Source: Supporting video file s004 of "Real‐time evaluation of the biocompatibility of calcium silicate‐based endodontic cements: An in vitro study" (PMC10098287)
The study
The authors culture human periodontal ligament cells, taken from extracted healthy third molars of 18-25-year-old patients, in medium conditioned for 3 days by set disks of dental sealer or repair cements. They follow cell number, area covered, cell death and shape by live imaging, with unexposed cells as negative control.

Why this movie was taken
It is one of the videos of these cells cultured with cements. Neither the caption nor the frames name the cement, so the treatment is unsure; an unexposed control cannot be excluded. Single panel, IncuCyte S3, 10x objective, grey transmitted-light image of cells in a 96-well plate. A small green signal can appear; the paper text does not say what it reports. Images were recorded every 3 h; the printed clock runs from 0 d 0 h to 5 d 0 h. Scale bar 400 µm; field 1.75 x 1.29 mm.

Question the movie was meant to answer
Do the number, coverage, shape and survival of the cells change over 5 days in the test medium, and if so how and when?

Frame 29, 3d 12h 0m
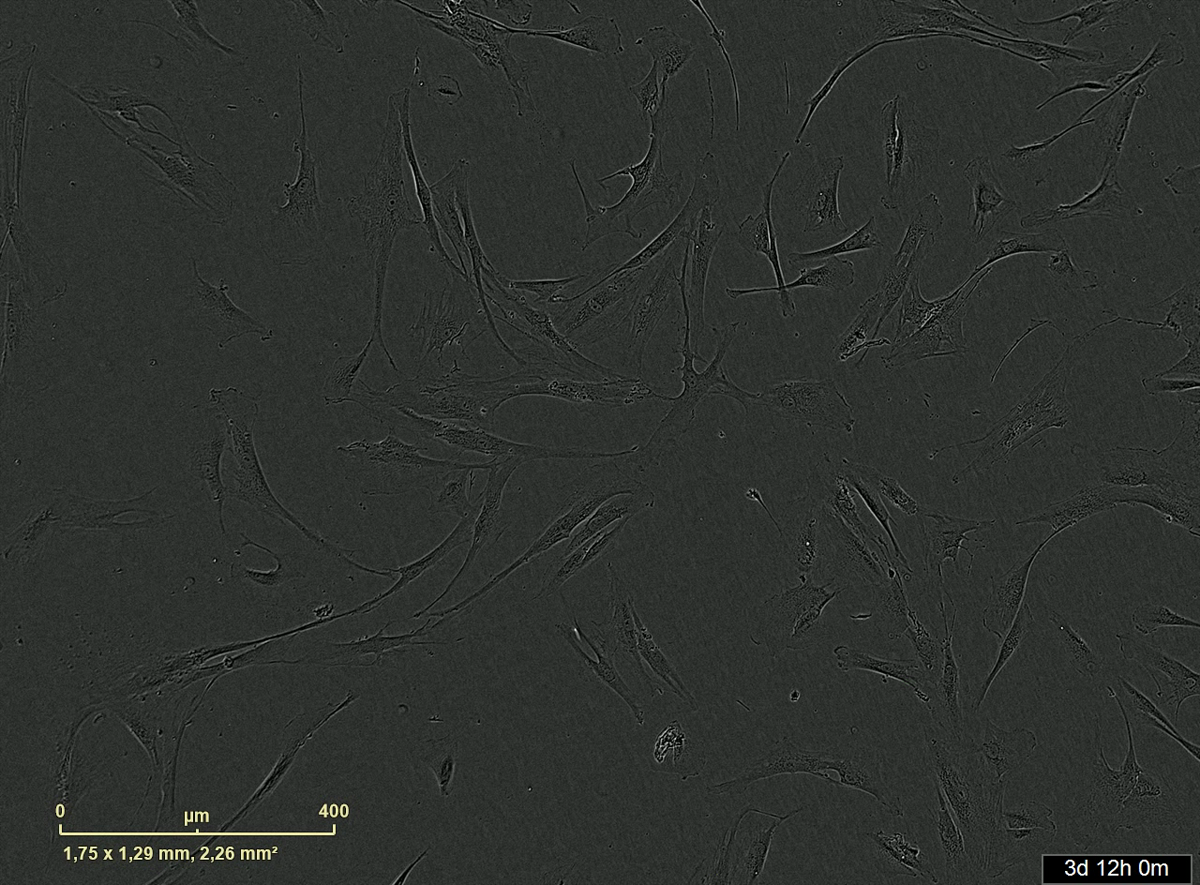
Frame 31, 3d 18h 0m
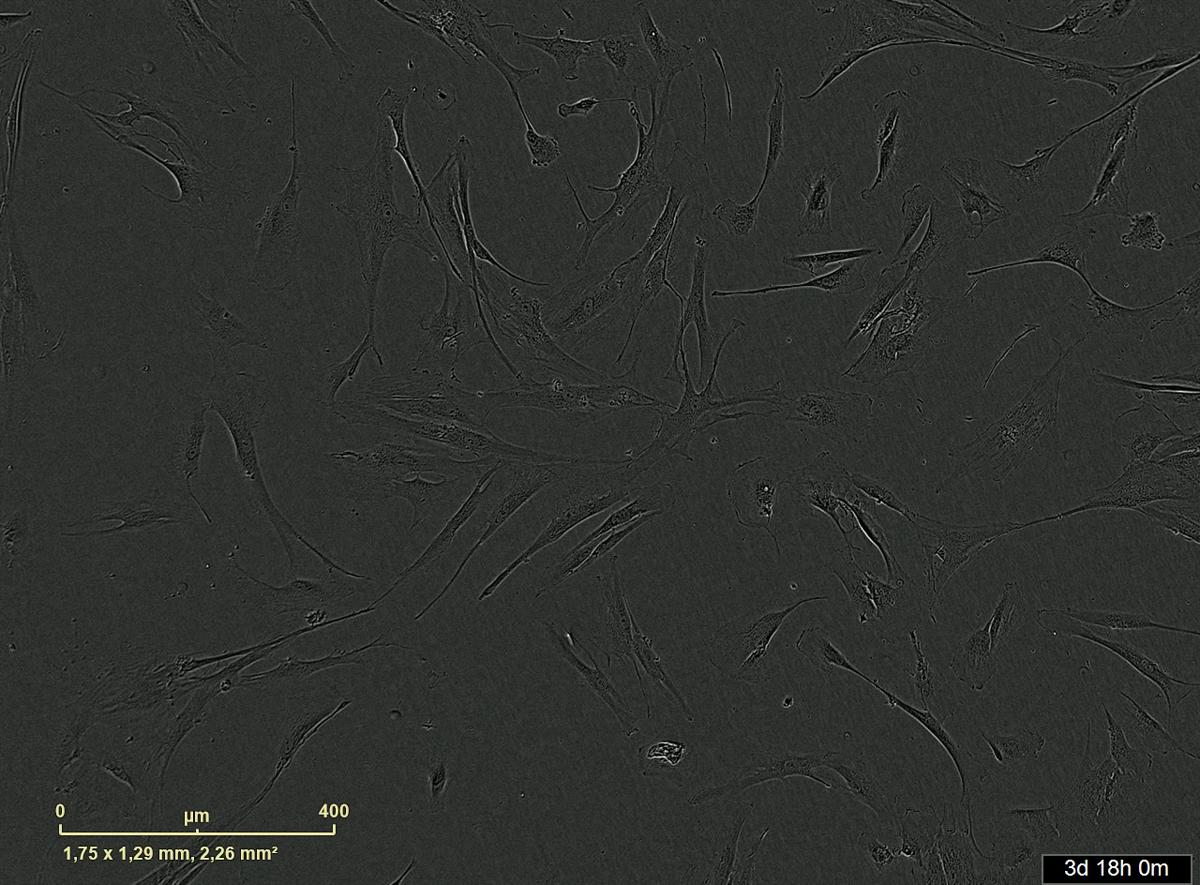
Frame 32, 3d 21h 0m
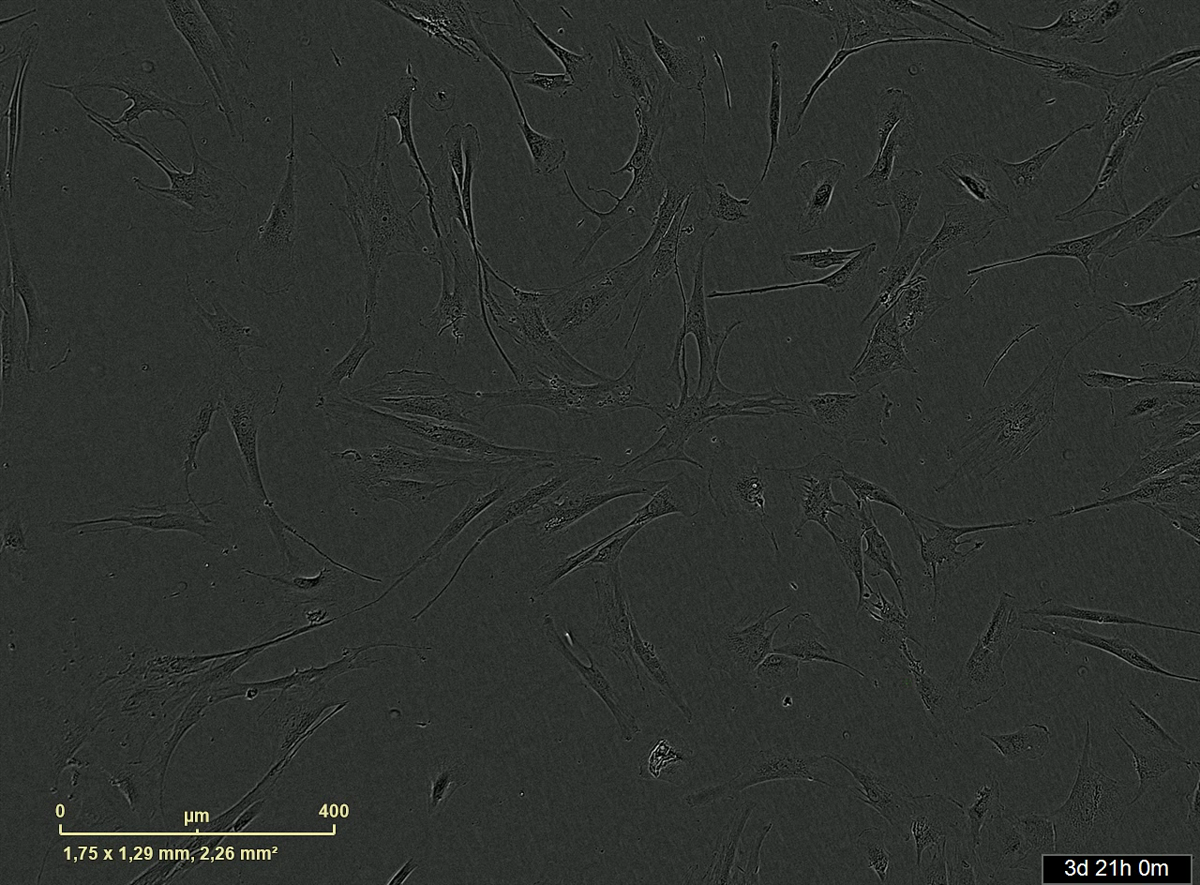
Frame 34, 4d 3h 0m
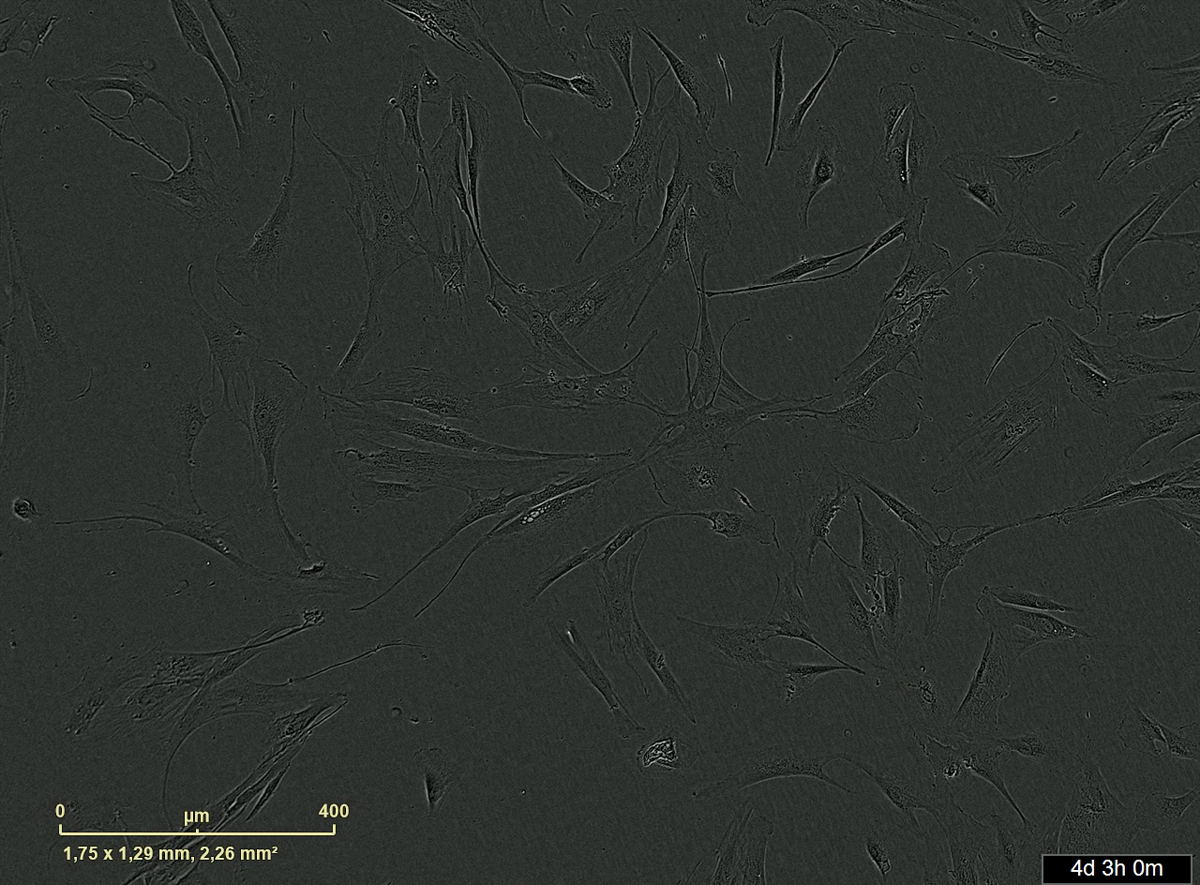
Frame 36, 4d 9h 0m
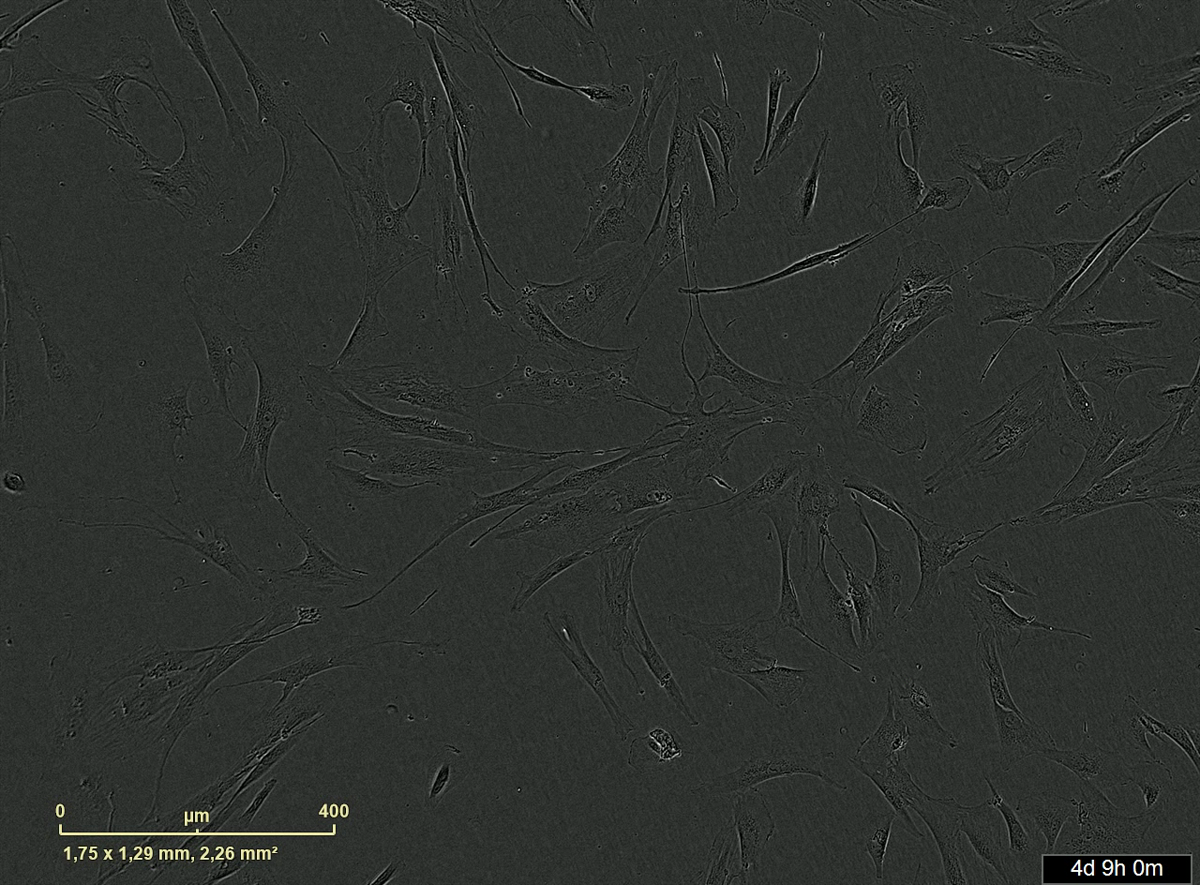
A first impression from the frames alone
A torn-off cell end seems to become the anchoring point for another cell's thread. Seen: the straight spindle's tip stays at almost the same spot from about 3d 12h. After the body recoils at 4d 12h, a straight, thin piece remains there until 5d. At 4d 12h the thin thread of the upright cell crosses this piece and continues down toward the branched cell. By 4d 15h the thread ends on the piece. At 4d 18h a forked thread still ends there, and by 4d 21h to 5d a triangular cell sits above with its base on the piece. Known: cells shed adherent rear ends, and threads need adhesions to hold tension. Inference: the remnant may pin the neighbour's thread and direct its advance, so a shed end would act as a local adhesive landmark. A chance crossing is the main alternative.

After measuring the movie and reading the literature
Torn-off cell tail meets neighbours' threads
In one movie a tooth-ligament fibroblast tears off and leaves its tail on the dish, one neighbour's thread is bent where it crosses that tail and a third cell then lands on it; whether the tail really holds or steers those cells is untested, and contact with such pieces is common by chance.

Fibroblasts that move away often leave their tails stuck to the dish. The first reader proposed that one such tail became an anchor for another cell's thread. The tail, the bent thread and the landing cell are there, but anchoring and steering are untested, and some measurements speak against them.

First, the adverse results. Randomly placed bars are touched by cells in about a third of cases within 9 h and about 60% within a day, so a cell reaching the piece proves little. The thread's crossing point slides 3.5-5.5 µm while the bar stays still, and the thread also hinged where no bar was visible. Bends at other thread crossings were not measured as a control.

What is seen: after stage jitter was removed, the long straight spindle's tip creeps forward until 4d3h, crosses two existing threads at 4d6h, then stays put. Between 4d9h and 4d12h the body pulls away and leaves a bar 79 µm long with no visible nucleus. Its left end stays within about 1 pixel until 4d18h.

In the one thread measured, the bend at the bar was 1.5° just before the tearing and 11.0°, then 7.7°, after it, while a hinge about 35 µm lower vanished. At 4d15h the thread is thick above the bar and faint below. This fits a thread caught on the bar, but one event cannot separate that from the lower hinge letting go.

The cell that ends up on the bar is not the thread's owner. It is a third cell already coming down from the upper right. It reached out at 4d18h to about the old crossing point and then spread over the bar, which shifted 18 µm and went on shortening. Following the leftover thread explains this as well as steering by the bar.

Counting this bar, 4 of 4 shed pieces followed by eye in the movie were contacted by later cells; they were not an unbiased sample. One of three other movies, s003, shows a similar event with unclear ownership; the other two were only sampled.

The sections of the paper I read, and five of its six figures, do not mention this. Fig 3 suggests the medium was ProRoot MTA. The nearest published result is that fibroblasts leave integrin-anchored membrane tracks that other cells grip, follow and remove (PMC10431708). What remains new is one torn tail with one bent neighbouring thread. Faster imaging with an adhesion marker, and cutting the bar free, would test it.

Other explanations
1. Chance crossing and chance contact. For: high base rate; the thread predates the bar; its crossing point slides. Against: bend appears as the bar is freed; cell edges drawn to points on pieces (by eye). About 35% as a complete account.

2. The third cell followed the neighbour's leftover thread, and the bar lies on that path. For: at frame 39 the cell is joined to the upper cell and the line to the crossing. Against: the process ends at the bar. About 45% as the cause of the cell's direction; not separable here.

3. Cell-cell bond: the spindle tip stuck to the threads it crossed at frame 35 and was torn off. For: the tip stopped 10-15 µm past the crossing. Against: the thread slid along it. About 30%, compatible with a foothold.

4. The lower hinge simply let go between frames 36 and 37, changing the thread's line, with the bend at the bar incidental. For: that hinge vanishes in the same interval. Against: a freed thread under tension should be straight, and it is bent at the bar. About 20%.

5. Separate nucleated cell or debris. Against: continuous with the spindle at frame 36, no nucleus seen. Below 5%.

6. Drift, focus or splicing. Against: registered on static background, bar end within 1 px over 12 h. Below 2%.

7. The landing cell is removing the piece. For: displaced and shortened under the cell. Against: already shortening before contact. About 30%, compatible.

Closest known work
PMC10431708 (opened in passages): cancer-associated fibroblasts, and other fibroblastic cells such as osteoblasts, leave membranous tubes anchored through beta5-integrin and stable for days; cancer cells adhere to them preferentially, follow them and gradually remove them. SAME: substrate-fixed shed membrane met by later cells and eroded. DIFFERENT, and all that is left as new: a torn-off tail 47-79 µm long, later cells of the same culture, and one neighbour's thread bent at the piece (1 event). That paper tested adhesion and preference; this movie does not.

Abstract openings only, not opened: PMC12528690 (apoptotic cells leave anchored footprints; here the source cell survives the tearing in view); PMC9786993 and PMC9023195 (migrasomes); PMC9091308 (vesicle-rich trails); PMC6695441 (engulfment by normal tissue cells); PMC7842913 (failed rear retraction and fragmentation).

Searches returned no title or opening describing a torn tail that pins a neighbour's thread; this is a limited search.

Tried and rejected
First bar detector used the wrong window and is void. First thread tracing was unstable; it also gave almost no bend at the bar at frame 37 (-8.4° above, -8.5° below), because it left the thread above the bar. It was replaced by tracing tied to hand-placed points and checked by overlay, so the bend depends partly on those points. The first random-bar test used a mask that filled enclosed background (coverage 0.38-0.52; 45% touched at 10-25 px, 17% at 25-45 px, 4% at 45-80 px); it was redone with a stricter body mask. No random-bar test was run for piece B. '4 of 4' pieces is not a rate: they were picked by eye. Rejected: that the bar directs the advance of the thread's owner, since the docking cell is another cell.

